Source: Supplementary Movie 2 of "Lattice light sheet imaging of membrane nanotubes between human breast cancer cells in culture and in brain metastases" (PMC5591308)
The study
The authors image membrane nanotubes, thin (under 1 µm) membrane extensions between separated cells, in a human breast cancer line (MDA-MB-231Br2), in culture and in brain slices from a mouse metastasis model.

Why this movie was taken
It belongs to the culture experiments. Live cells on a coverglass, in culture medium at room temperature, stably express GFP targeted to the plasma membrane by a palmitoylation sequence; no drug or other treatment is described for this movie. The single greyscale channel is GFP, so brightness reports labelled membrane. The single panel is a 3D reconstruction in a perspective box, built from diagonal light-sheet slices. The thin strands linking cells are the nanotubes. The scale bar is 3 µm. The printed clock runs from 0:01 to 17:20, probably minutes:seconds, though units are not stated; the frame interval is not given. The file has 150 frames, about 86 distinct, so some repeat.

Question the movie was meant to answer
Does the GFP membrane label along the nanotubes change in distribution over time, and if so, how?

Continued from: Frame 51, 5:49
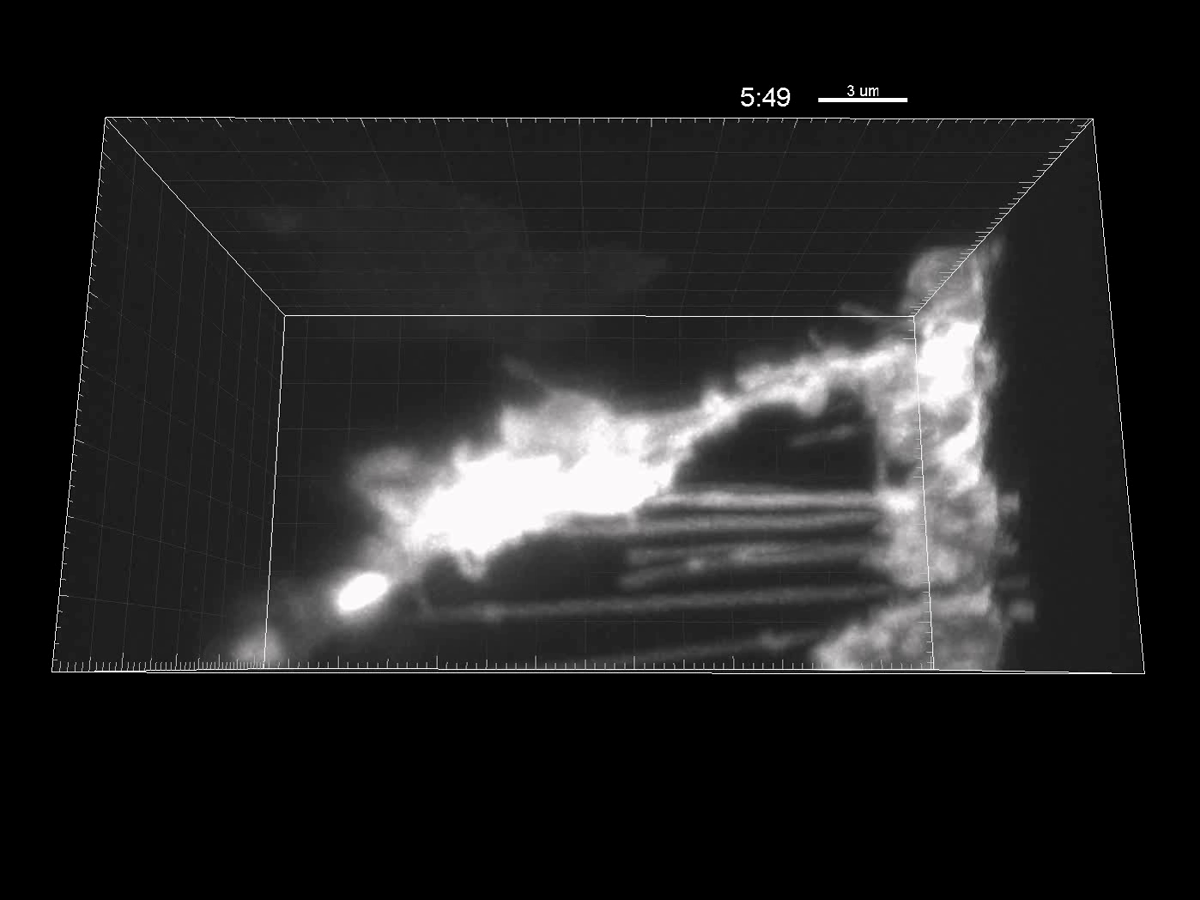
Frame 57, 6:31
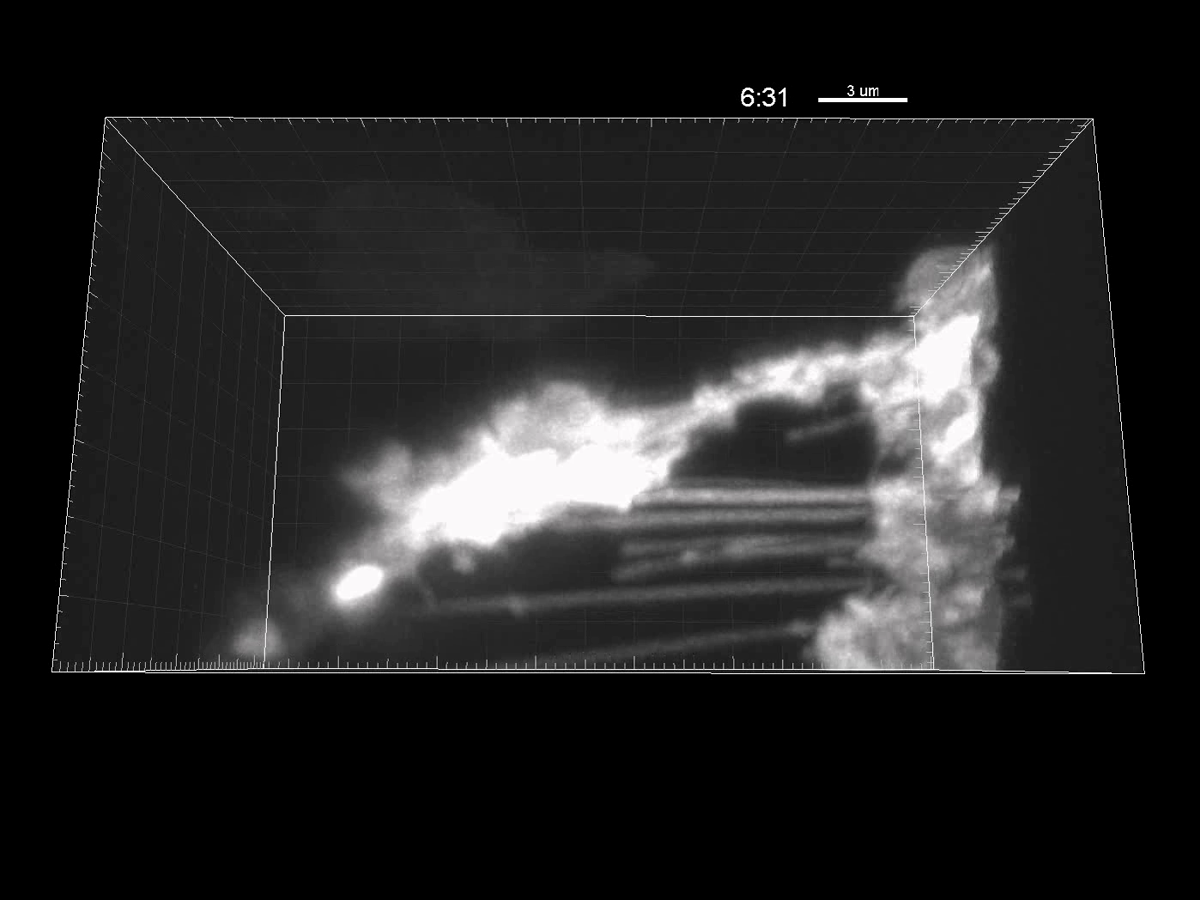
The lower nanotube continues to carry label toward the ruffled cell. Its bead lies roughly 1 µm farther along, well clear of the brighter cell's spike, while the middle tube's swelling moves only slightly, the opposite way, with the rest of the sample. A second step in the same direction strengthens the case for one bead. With volumes about a minute apart, its net speed is near 0.015 µm/s, compatible with slow membrane or actin flow, or intermittent transport. The lowest tube's packet has also advanced about 1 µm and now sits against the ruffled margin, slower than in its previous step.

On the uppermost tube, label is now nearly even, and the bright patch at its junction has dispersed into a broad, patchy lobe. Membrane unfolding or spreading could explain this.

The strand framing the gap has broken up or withdrawn, and fine spikes above have disappeared. The free strand beneath the upper bridge now appears continuous with the ruffled cell, probably a filopodium rooted there.

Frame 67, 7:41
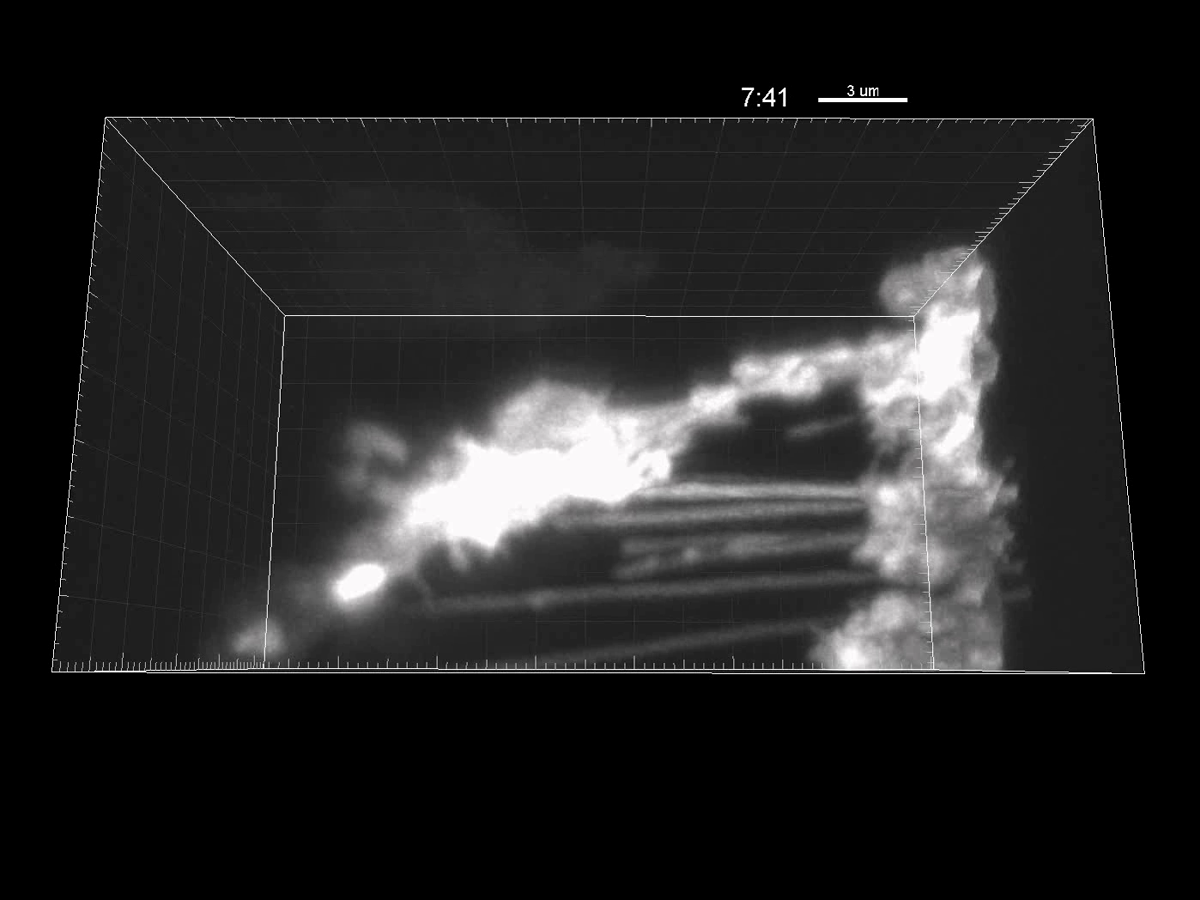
The bead on the lower nanotube is still travelling toward the ruffled cell, now about 0.7 µm farther along, while the middle tube's swelling barely shifts. A third step in the same direction supports one bead moving at a net 0.01 µm/s, as slow as the first bead on the uppermost tube. Slow membrane or actin flow could carry it, as could intermittent transport. The lowest tube's packet, which lay against the ruffled margin at 6:31, is gone and that tube is nearly even. It has probably passed into or under the margin, though flattening would look similar.

The uppermost tube is brighter toward the brighter cell, where a faint companion strand runs beside it and converges toward the ruffled margin. They may be a fork or two tubes overlapping in depth, so some of its earlier brightness changes could reflect tubes shifting together or apart rather than label moving along one tube.

The ruffled cell's lobe has gathered into bright folds, and a gap has opened below it around the lower tube. Above, a rounded protrusion has enlarged, while the upper bridge has become lumpier, probably through actin-driven remodelling. The free filopodium stays in place. These changes appear together after 7:27.

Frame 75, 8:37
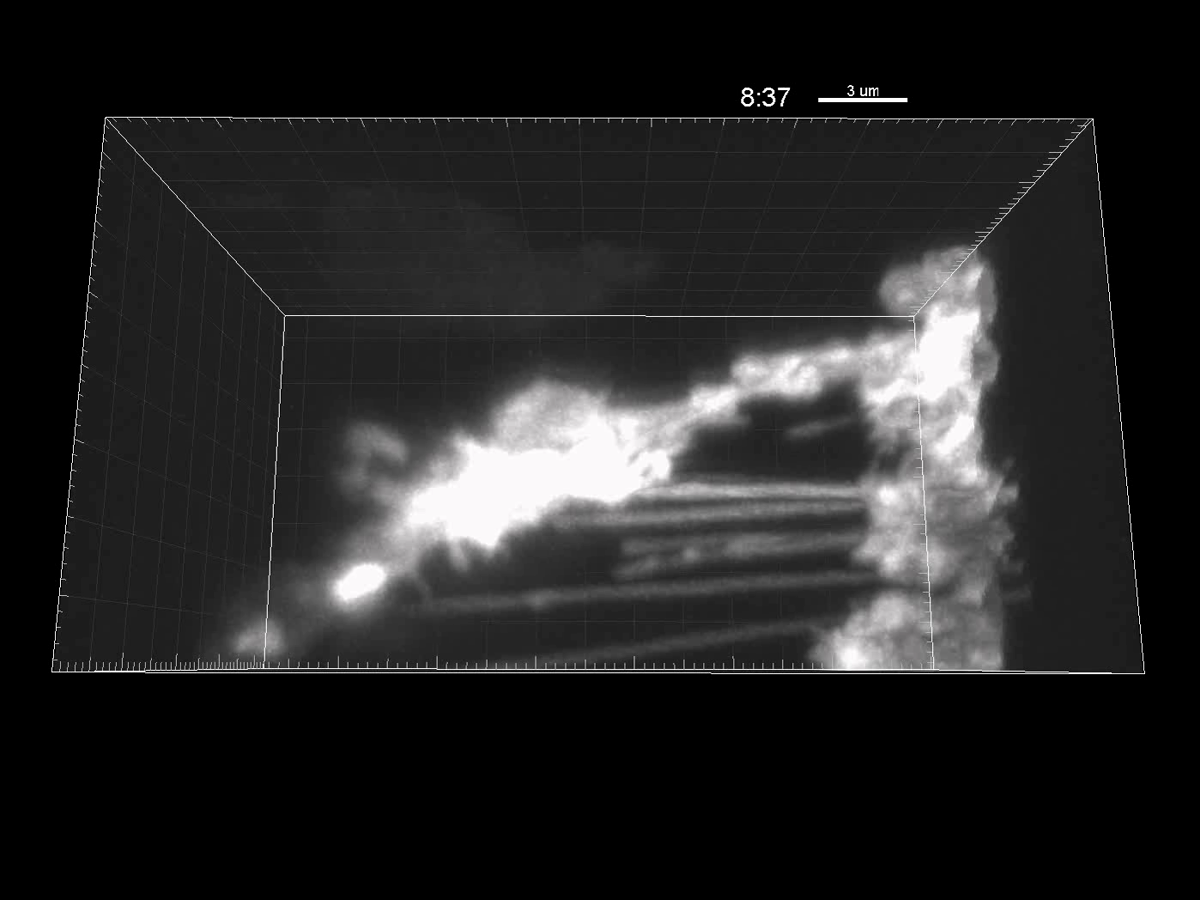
The cells and nanotubes show no visible change over these 56 seconds, most likely because the 7:41 volume is still on display. At its earlier net speed, the bead on the lower nanotube should have advanced by roughly another 0.5 µm, yet it has not shifted. The ruffled lobe, the brighter cell's short spikes and the free filopodium are also unchanged in every detail. A real pause would have to stop tube transport and actin-driven remodelling in both cells at once, which is unlikely after the changes seen at each earlier update.

The interval therefore neither shows that the bead has stalled nor adds support for the middle tube's swelling being anchored. It also cannot settle whether the uppermost tube's two strands are a fork or separate tubes overlapping in depth. The updates so far fit one volume about every 65 seconds, so faster or reversing movements between volumes remain unseen.

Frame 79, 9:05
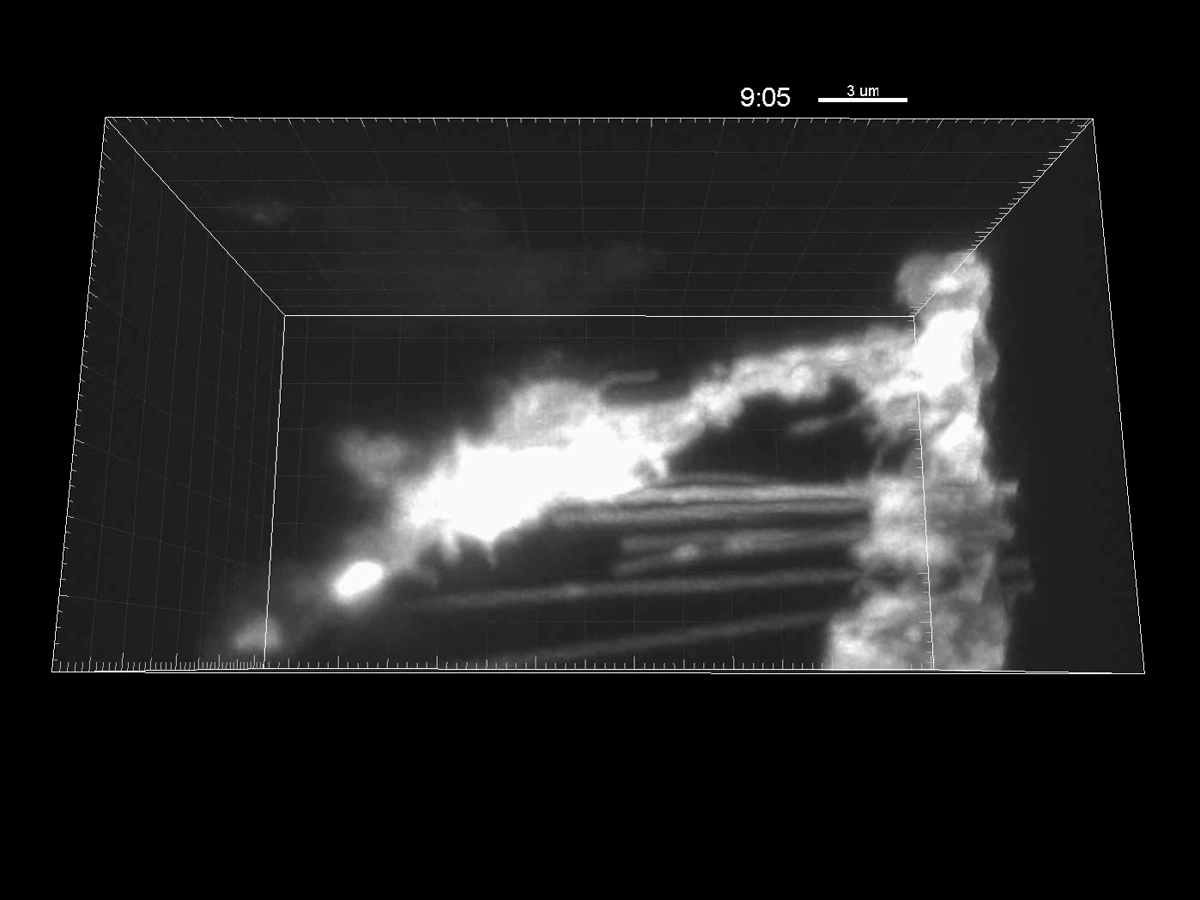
The bead on the lower nanotube has made its fourth step toward the ruffled cell, now about 1.2 µm farther along, while the middle tube's swelling stays almost in place. That supports transport along this tube rather than sample drift. Over roughly 65 seconds its net speed is near 0.02 µm/s, about twice the previous step, so progress is uneven, as intermittent transport or variable membrane flow would give. The middle swelling is brighter, with a more distinct elongated patch ahead of it, so membrane may be gathering locally there without net travel.

Near the brighter cell, a faint strand now bows away from the uppermost tube before converging on it. This bow suggests that the strand is slacker than its neighbours, though a fork and a separate tube remain possible.

The brighter cell has a new finger-like projection on its far side. The ruffled cell's free filopodium now shows a thin stalk and thicker tip, strengthening the case that it is rooted there. All this appears between 8:37 and 8:44, then holds.

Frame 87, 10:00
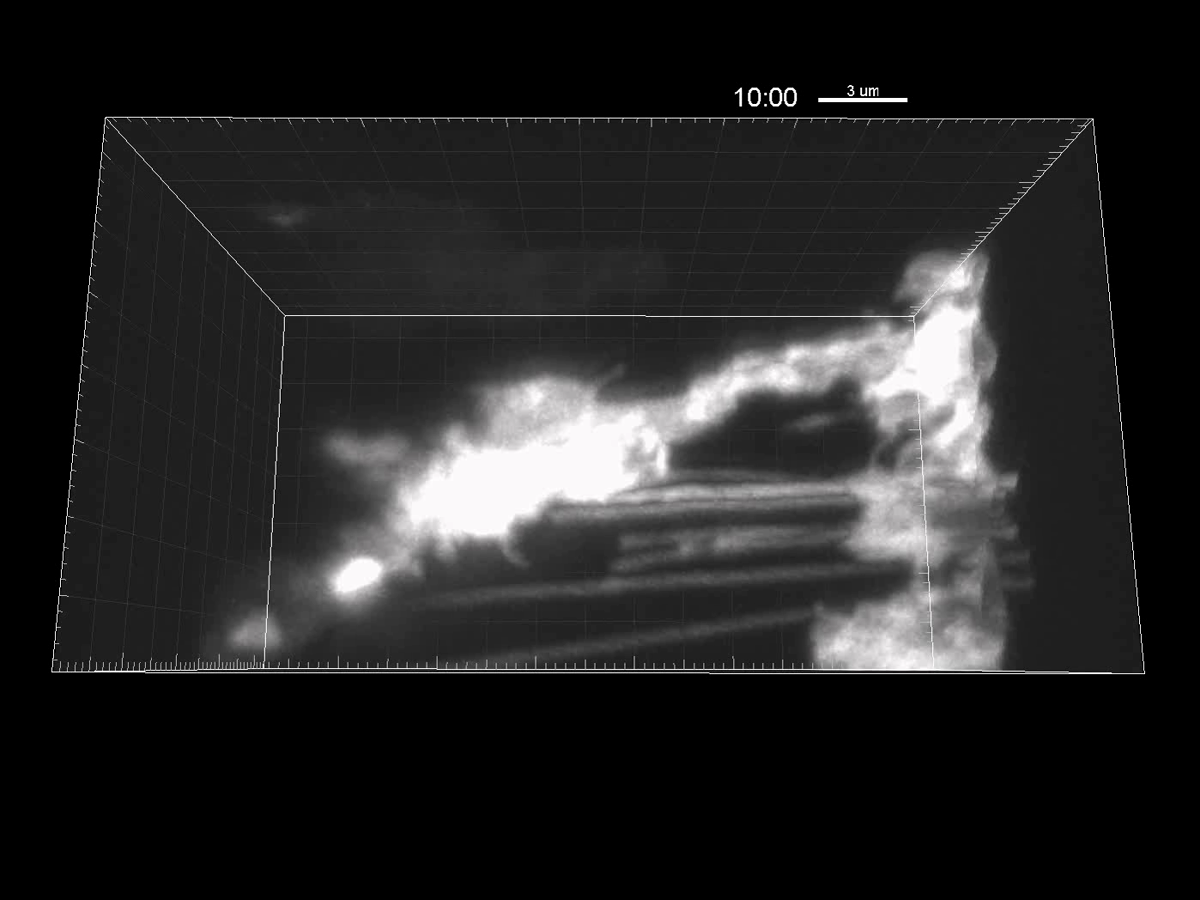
The bead on the lower nanotube is still moving toward the ruffled cell. It lies about 1.3 µm farther along, again near 0.02 µm/s, but is dimmer and broader than at 9:05, as if some of its membrane were spreading into the tube; a change in depth could look similar. It remains roughly 9 µm from the ruffled cell. The middle tube's swelling has dimmed in place while the elongated patch ahead remains, consistent with local spreading of label. The two neighbouring tubes thus differ again: one carries its packet onward, the other holds it.

The ruffled cell has opened a wide gap around the lower tube, exposing more than 1 µm of straight tube that continues toward an attachment deeper in the cell, or past it. Membrane above and below the gap has spread toward the tubes, probably by actin-driven protrusion. The brighter cell now shows a looped fold near the tubes, and its far-side finger has shortened or swung upward. The free filopodium's stalk has faded. The changes appear together between 9:26 and 9:53.

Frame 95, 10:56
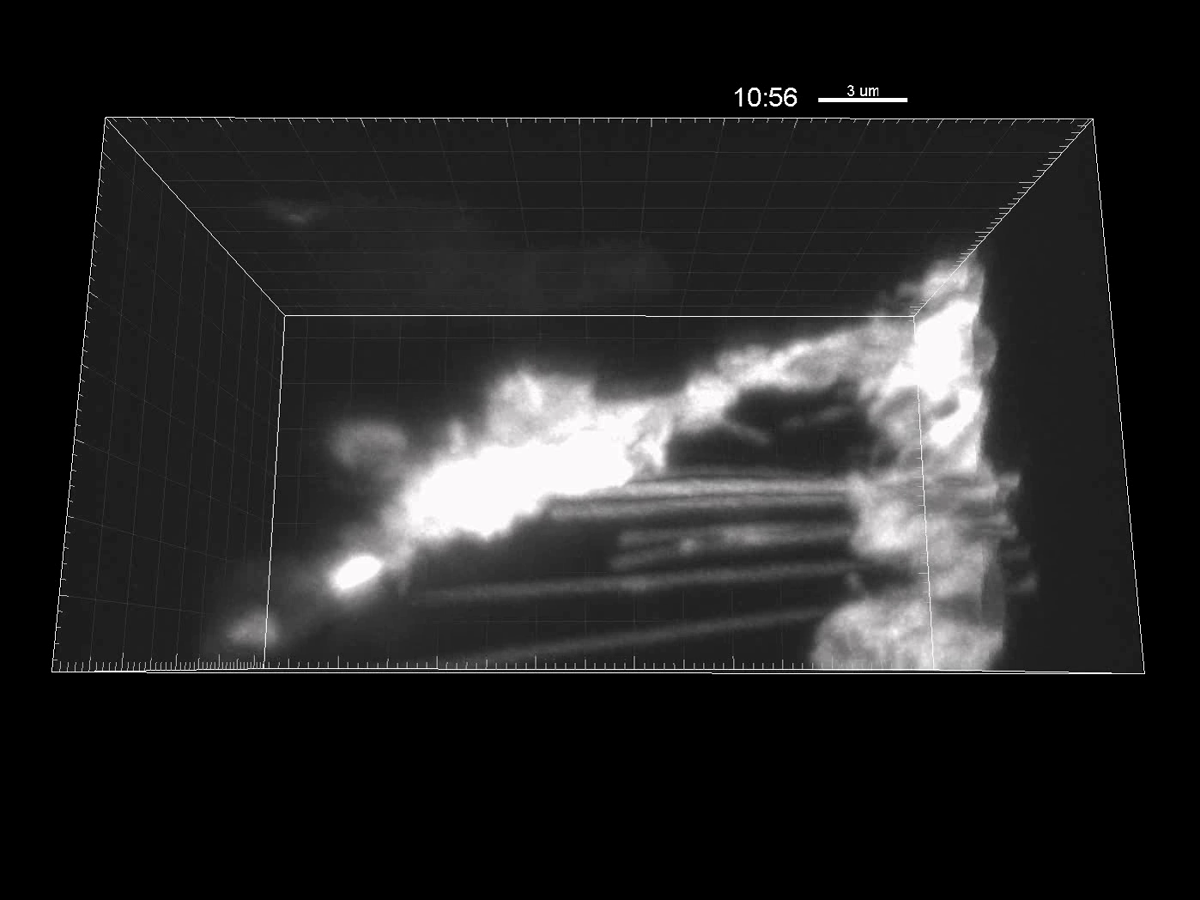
The bead on the lower nanotube advances only about 0.7 µm in this update, near 0.01 µm/s, and is spread over roughly 1 µm of tube. Its progress is thus uneven, as intermittent transport or variable flow would give. The middle nanotube's swelling has sharpened again into a compact bright spot at nearly its old place, and the elongated patch ahead of it has also become more concentrated. Dimming and recovery on the same stretch favour a lasting local membrane reserve or tethered cargo over a packet being carried along, although movement in depth could also change its brightness.

The cells are still remodelling around taut tubes. A new filopodium-like projection, about 1.5 µm long, slants from the underside of the upper bridge, while the ruffled cell's opposing strand is visible over more of its length. The two do not meet. The brighter cell's short spike near the lower tube has gone, probably retracted, and its upper protrusion has grown. The ruffled cell has partly filled the gap around the lower tube and rounded its lower margin, consistent with actin-driven spreading. These changes appear after 10:28.

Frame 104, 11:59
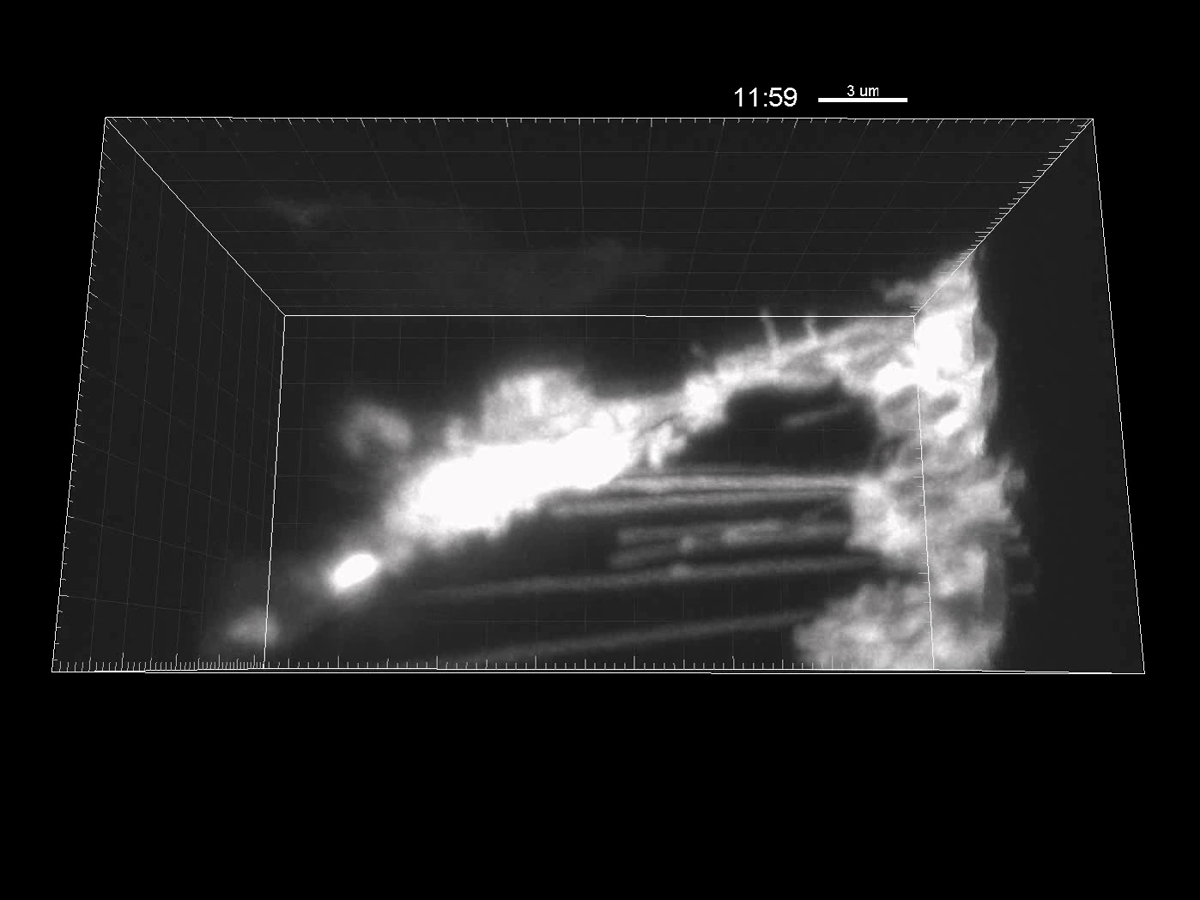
The lower nanotube's packet has moved about 1.5 µm closer to the ruffled cell and gathered again into a compact bead, now about 6 µm from it, while the middle tube's swelling stays in place. Its net speed is back near 0.02 µm/s after the slower step. Because it has sharpened while moving, its earlier broadening was not a permanent loss into the tube: the membrane may have spread and re-gathered, or the bead may have shifted in depth. A vesicle or membrane bulge carried in bursts would fit this. The middle tube's elongated patch also persists, again suggesting a lasting local reserve.

Two filopodium-like spikes, each about 1 µm long, now rise from the upper bridge, while the projection beneath it has gone, probably retracted. The ruffled cell's lower margin has advanced roughly 0.5 µm toward the tubes with a more jagged edge, consistent with actin-driven protrusion. The tubes stay straight throughout. These changes appear after 11:38.

